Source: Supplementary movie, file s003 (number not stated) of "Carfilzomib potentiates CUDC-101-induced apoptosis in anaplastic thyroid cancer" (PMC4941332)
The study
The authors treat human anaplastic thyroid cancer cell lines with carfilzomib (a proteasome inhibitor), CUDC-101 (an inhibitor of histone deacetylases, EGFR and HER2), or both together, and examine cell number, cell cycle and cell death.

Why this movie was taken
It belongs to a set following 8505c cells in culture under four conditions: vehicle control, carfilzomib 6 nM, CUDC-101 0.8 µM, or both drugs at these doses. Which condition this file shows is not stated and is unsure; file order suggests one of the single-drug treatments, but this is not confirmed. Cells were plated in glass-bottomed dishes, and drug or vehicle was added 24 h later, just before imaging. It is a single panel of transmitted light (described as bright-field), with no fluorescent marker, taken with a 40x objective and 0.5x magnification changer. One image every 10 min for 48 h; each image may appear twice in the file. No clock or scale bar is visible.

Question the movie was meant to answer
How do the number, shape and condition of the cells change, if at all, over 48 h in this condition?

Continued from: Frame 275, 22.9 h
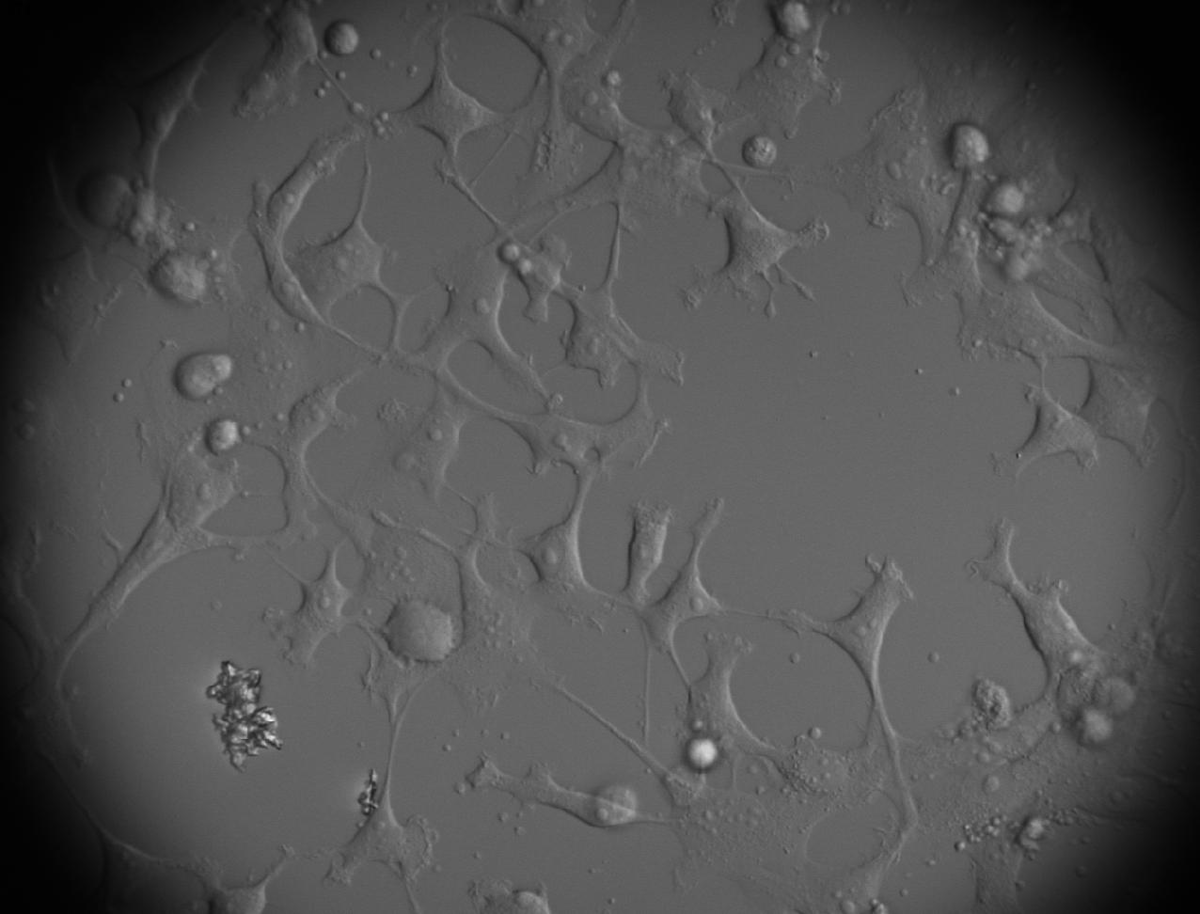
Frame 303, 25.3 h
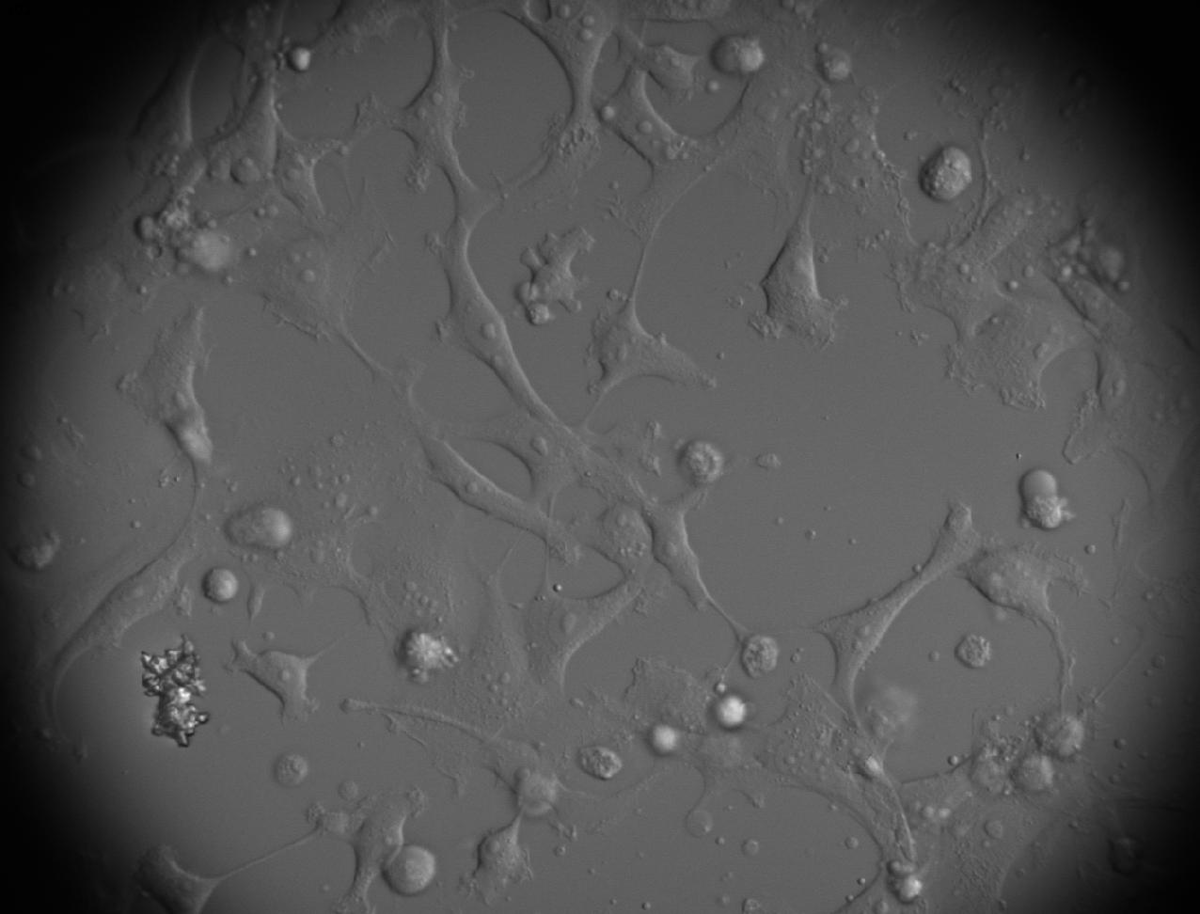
Detachment and death are increasing, but division continues. At upper right a large smooth sphere, formed by about 23.3 h, became two bodies at 24.0 h, one of which was spreading by 24.6 h, so anaphase and mitotic exit still work in some cells. The lower-left dome I thought was reattaching instead pulled into a compact sphere by 23.3 h, held that state until 24.1 h, then broke into a knobbly cluster by 24.5 h that had not recovered by 25.3 h. Apoptosis is likely. The earlier nucleus-like outline hints that it died after failing or skipping mitosis, but that is a guess.

More rough, round bodies now sit singly in open areas and across the sheet. Several appeared or moved between time points, so they are probably unattached cells or remnants, some carried in from elsewhere. One small, bright sphere arrived above the central cells at 23.2 h, out of focus, and slid down past them; the narrow central cells stayed attached beneath it. The upper-right stalked sphere roughened without splitting and had lost its stalk by 25.1 h, and the left-hand spheres persist.

Survivors still exert traction: the central cells have drawn into long, aligned strands, and the lower-right cell crawled inward to meet its neighbour. Without a control, drug toxicity remains unproven.

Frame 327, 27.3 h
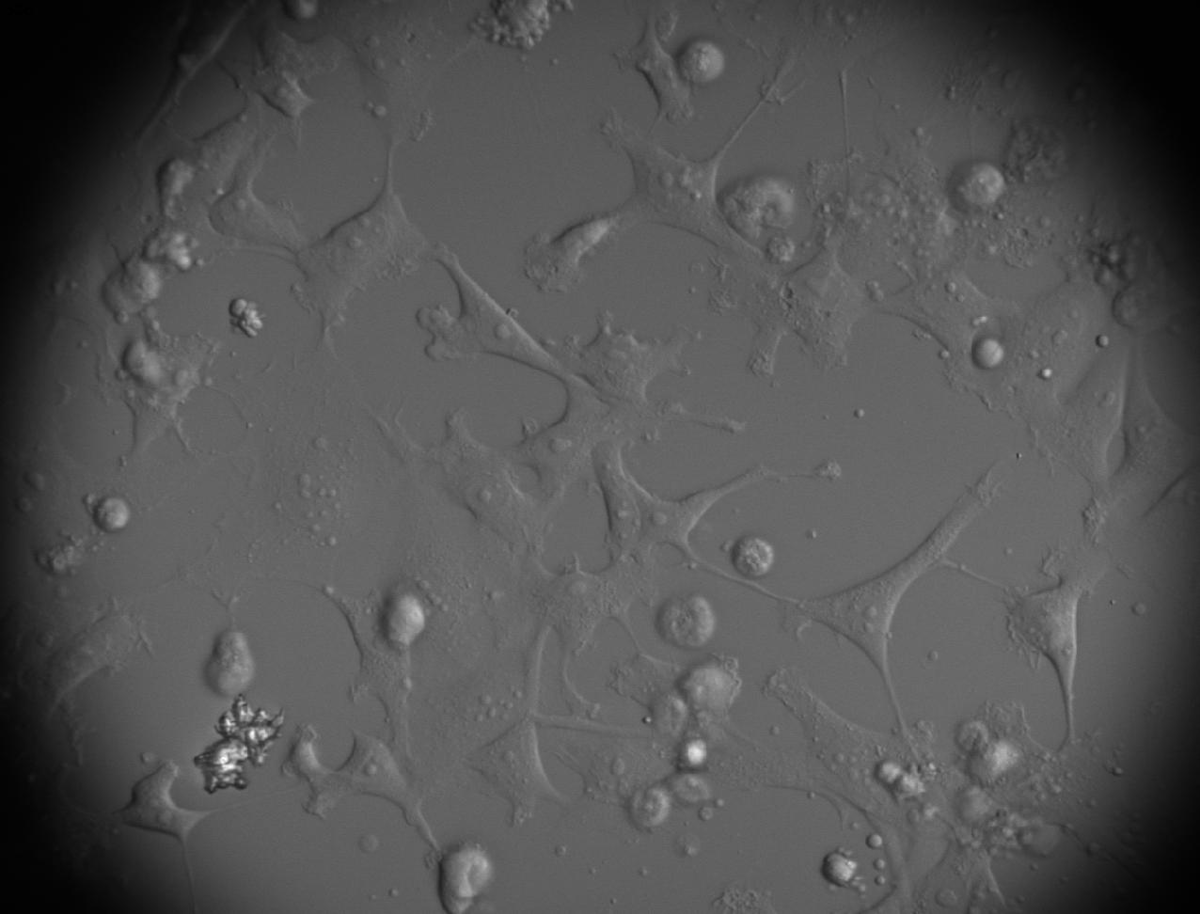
Surviving cells are re-forming contacts while rounded cells accumulate, and again I can confirm no division. The lower-left knobbly cluster smoothed from about 26.6 h into an ovoid body on the margin of the broad cell, so my apoptosis call was premature; it may be a recovering cell, or compact remains. The crumpled mid-field body likewise probably regained traction, ending as an elongated cell with a ruffled front. The small star-shaped cell nearby rounded at 25.9 h and had respread by 26.3 h without a visible split, then joined the broad cell's edge.

The oval left-hand cell became two-lobed but stayed one body, and now hangs on a fine tether: failed cytokinesis or plain contractility would fit. Rounded cells gather at lower centre, and fragments thicken at lower right, consistent with continuing death. The right-hand lobed pair vanished after 26.9 h, probably detached. The long central strand released its upper end and shortened, as actomyosin tension would cause.

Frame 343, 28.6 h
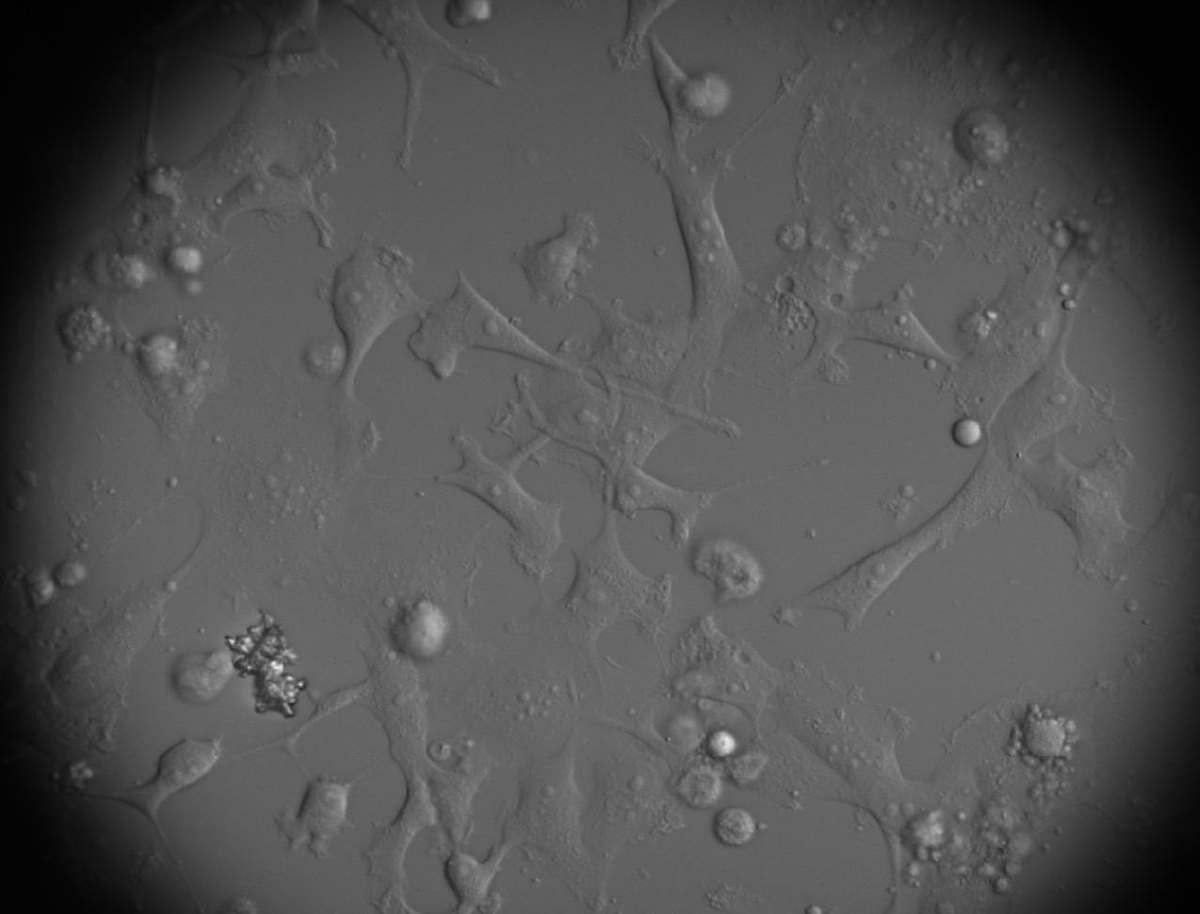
A cell that was still spread is now dying, while another has probably divided. The right-hand star cell began drawing in at 27.5 h, thickened to a lozenge at 27.9 h, was covered in small blebs by 28.2 h, and is now a rounded core ringed by vesicle-like blebs, shifted toward its old tail anchor. Apoptosis is very likely, with actomyosin contraction blebbing the cortex as adhesions fail; it came without a prolonged rounded phase, so any preceding mitotic arrest was not visible.

At the lower-left edge, a rounded cell became several lobes by 27.5 h, and spreading cells occupied its place by 27.9 h. Rapid respreading favours mitotic exit, possibly multipolar, though the daughter number is unresolved.

The elongated right-hand cell released its side and lower tethers, then reached the right-hand sheet by 28.3 h, and the upper-central cell stretched down to the cluster, so motility persists. Round bodies shifted through the central gap, consistent with detached cells.

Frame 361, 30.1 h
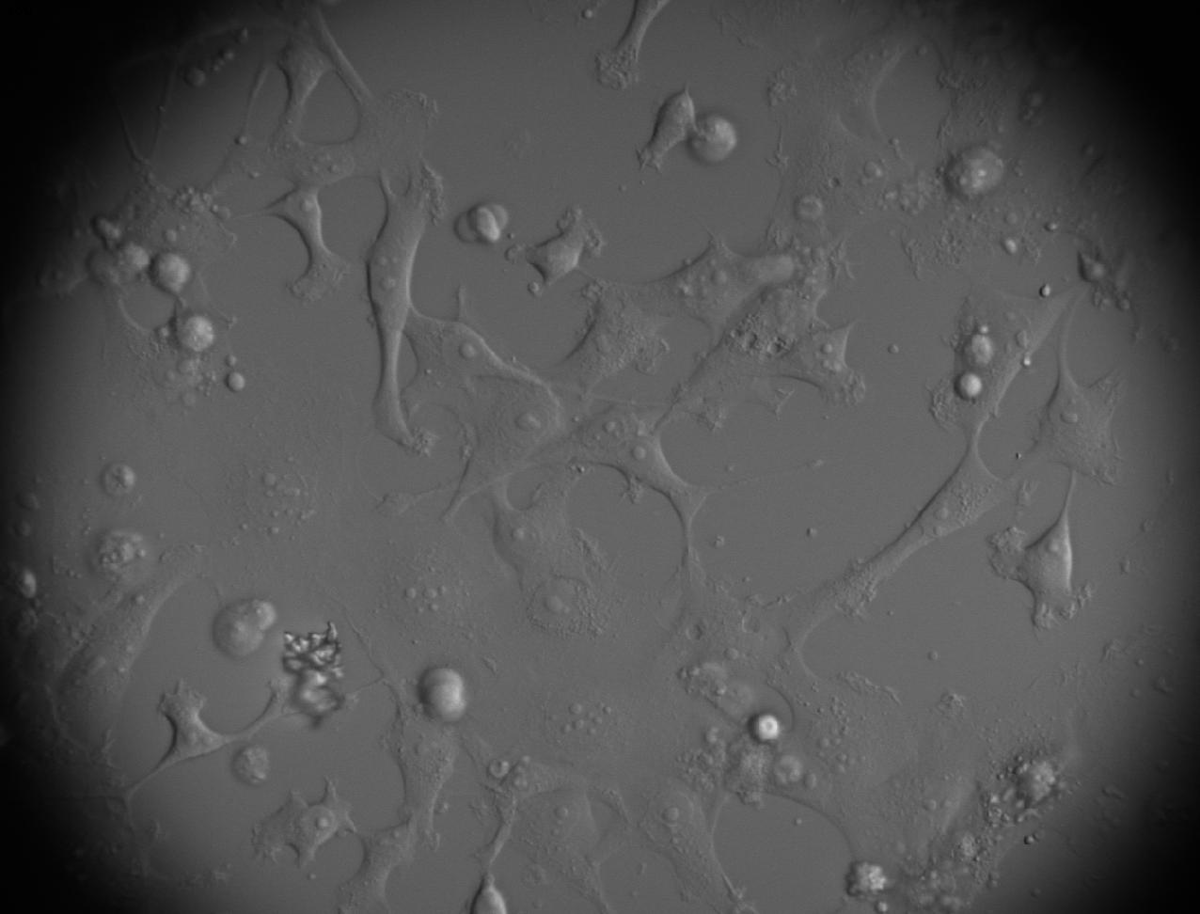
The attached cells are releasing tethers and crawling into new contacts while rounded cells persist, and I can confirm no new division. The upper-central strand parted by 28.9 h, probably where two cells met. The upper partner shrank to a short ruffled spindle beside its undivided sphere; the lower one pulled down by 29.6 h and joined the central cells, as actomyosin tension would do once an adhesion fails. The upper-left cell stretched into a long spindle, and the lower-left spindle put out new ruffled fronts, so motility survives.

The right-hand blebbed cell has not smoothed or respread almost two hours after blebbing began and is now a crumpled, granular core, strengthening the case for apoptosis. The lower-left ovoid became a smooth sphere and shifted downward; a line now crosses it, but early furrow, overlap and lobing cannot be separated. Round bodies vanished from the right of the central gap and below, consistent with detachment.

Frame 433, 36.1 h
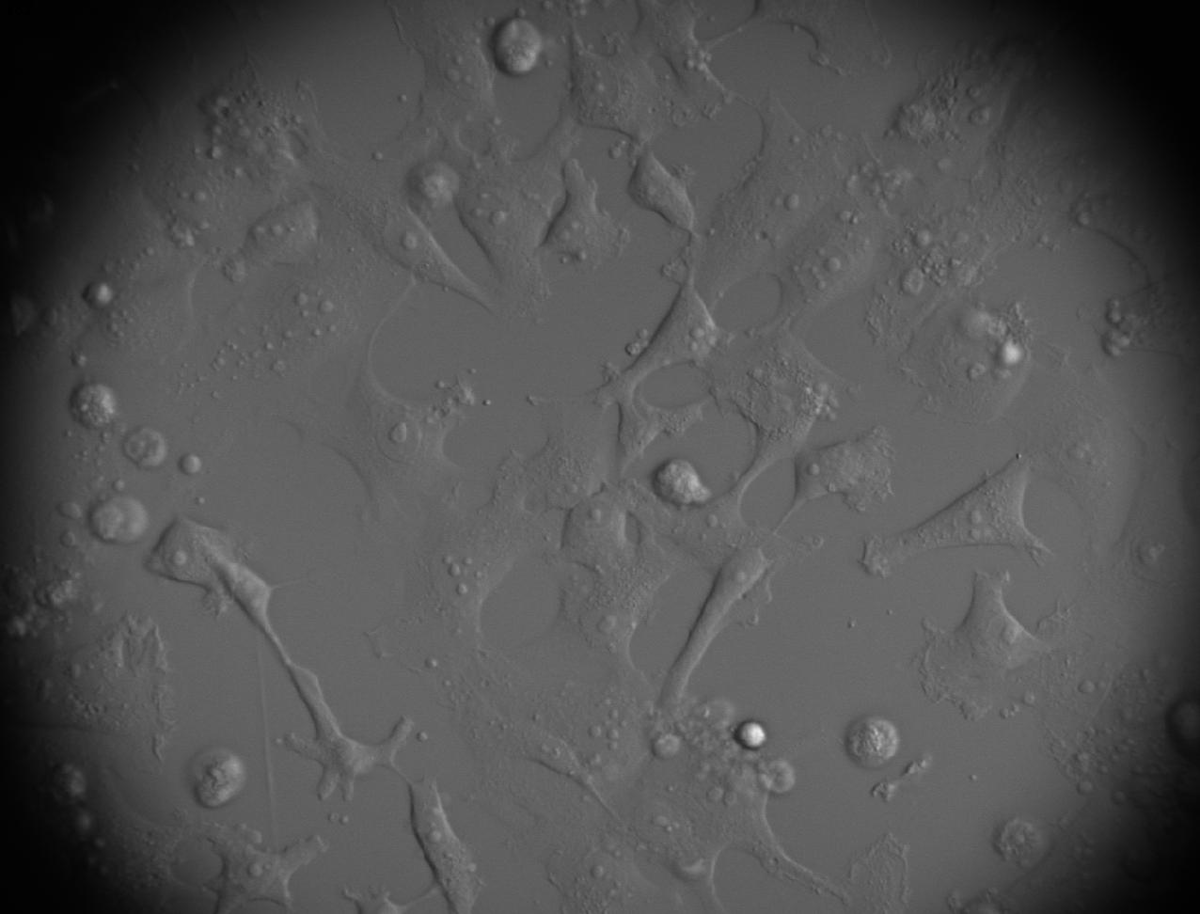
Surviving cells are regaining spread area in the upper centre, and division has probably continued, while long-rounded cells stay undivided or disappear. A cell on the central sheet rounded by 30.7 h, stayed a smooth sphere until 31.9 h, then within about 10 minutes stretched into several blebbing lobes. One part respread by about 32.4 h and another stayed round until about 33.1 h before flattening. Delayed, uneven cytokinesis fits best; death does not, since nothing was left behind as a condensed body.

The small star-shaped cell nearby stayed compact, with ruffles along one side, until about 34.1 h and had spread by 34.8 h with no split seen. Other cells have spread or crawled into the gap around it, so adhesion and lamellipodial motility persist well into the second day. The lower-left sphere stayed single until 34.1 h and was gone by 35.1 h, probably detached, so the line across it was not a furrow that completed.

A rough, round body has just arrived over the central cells, none of which has rounded, so it is probably a loose cell carried in. At lower right the fragment-rich cluster has cleared, by dispersal or engulfment. Two left-hand cells now pull on a shared, narrow bridge.

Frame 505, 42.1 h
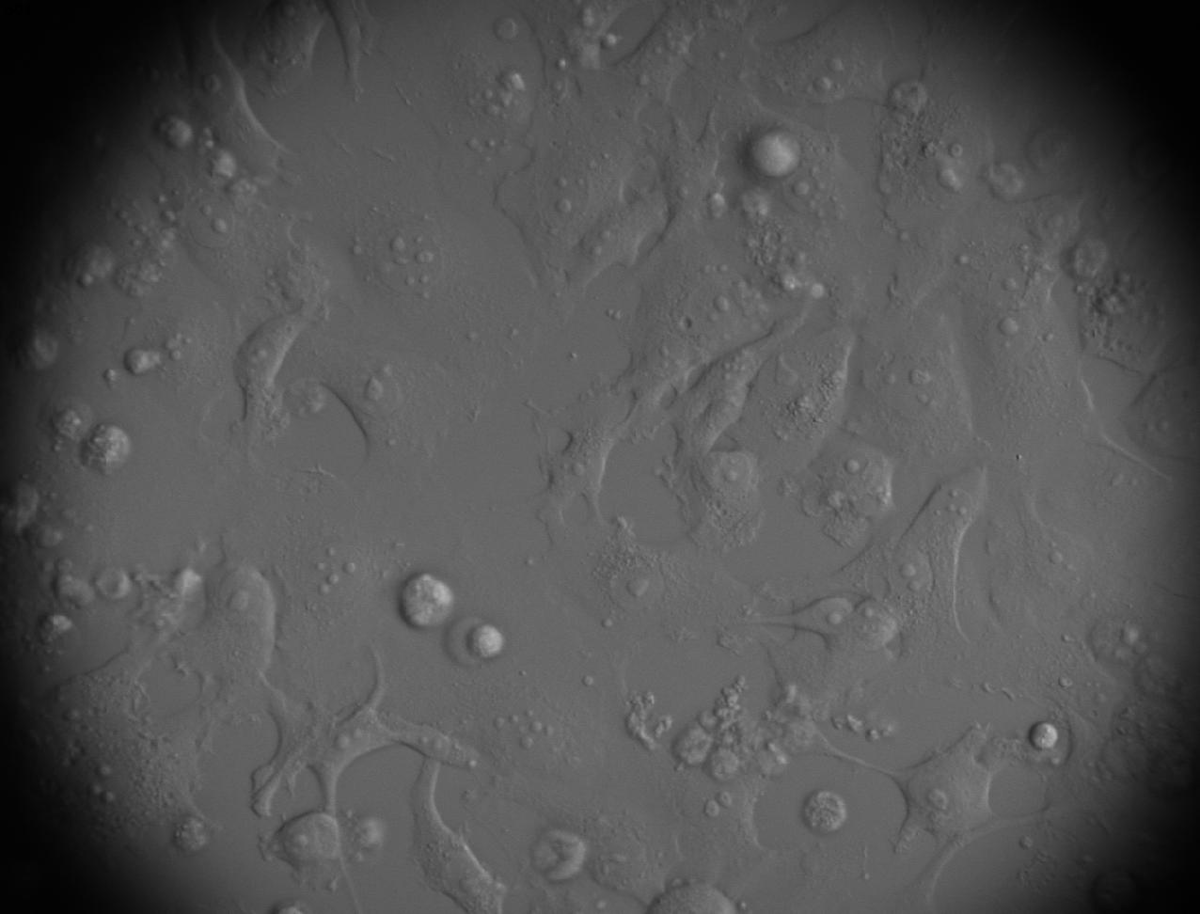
The culture can still divide late in the second day, while a growing set of round cells does neither. A central spindle rounded into a smooth sphere by 38.2 h, was two bodies at about 38.4 h, and by 40.1 h had been replaced by spreading cells. Rounding to cleavage took about half an hour, so mitotic exit is still not blocked in every cell.

Other rounded cells did not complete that sequence. At upper right, a spread polygonal cell rounded by 38.8 h and showed two overlapping lobes between 39.5 and 40.0 h, yet is a single round body again at 42.1 h. Failed cytokinesis would fit, though an overlapping loose body could look similar. The sphere in the left-centre gap is an older round body that came loose near the top at about 37.5 h and slid down by 38.1 h, so it is barely attached. The rough body over the central cells was likewise carried away by 36.5 h. The right-hand polygonal cell repeatedly drew in and spread without a visible split.

Surviving cells now form a broad, thin sheet at right, so adhesion persists there. The lower-central cluster has become more fragmented, consistent with continuing death, and blurred round bodies indicate cells or remnants above the glass.

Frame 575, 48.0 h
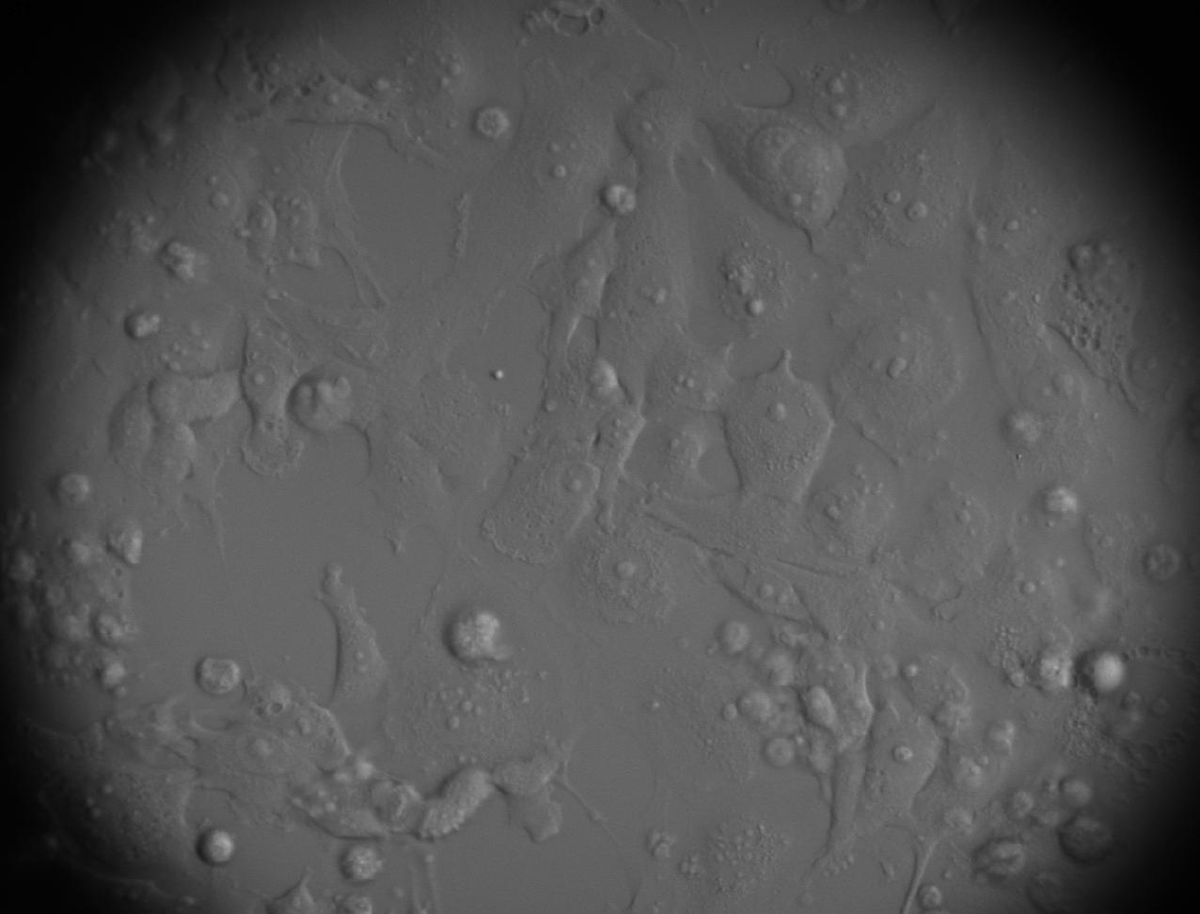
The culture ends as two populations: motile, well-spread survivors, mainly in the centre and at right, and loose round bodies that gather along the left edge and around the lower-right cells. Their repositioning suggests weak attachment, consistent with continuing detachment and death, although some may be viable.

The upper-right sphere, round since 38.8 h, became two-lobed by 43.0 h, flattened from about 45 h and is now one large dome holding two rounded masses with a line between them. A binucleate cell after failed cytokinesis, or two overlapping daughters, could look like this. A left-centre sphere remains round and is now rough with a bulge, though its identity is less certain because a second large sphere appeared briefly at 44.1 h.

At left, a diamond-shaped cell thickened at 45.9 h and pulled into three raised bodies by 46.3 h, which stretched out as three arms by 46.5 h. A three-way division is possible; contraction into lobes that stay joined would look similar. Below it, another broad cell contracted into a thick block trailing a thin tether by 47.0 h, then became lobed at 47.6–47.7 h, through division, blebbing or respreading. Central cells retain clear nucleoli and adhesion. Over 48 h, some cells divided while others died or rounded without splitting, but this movie alone cannot give the drug's contribution.

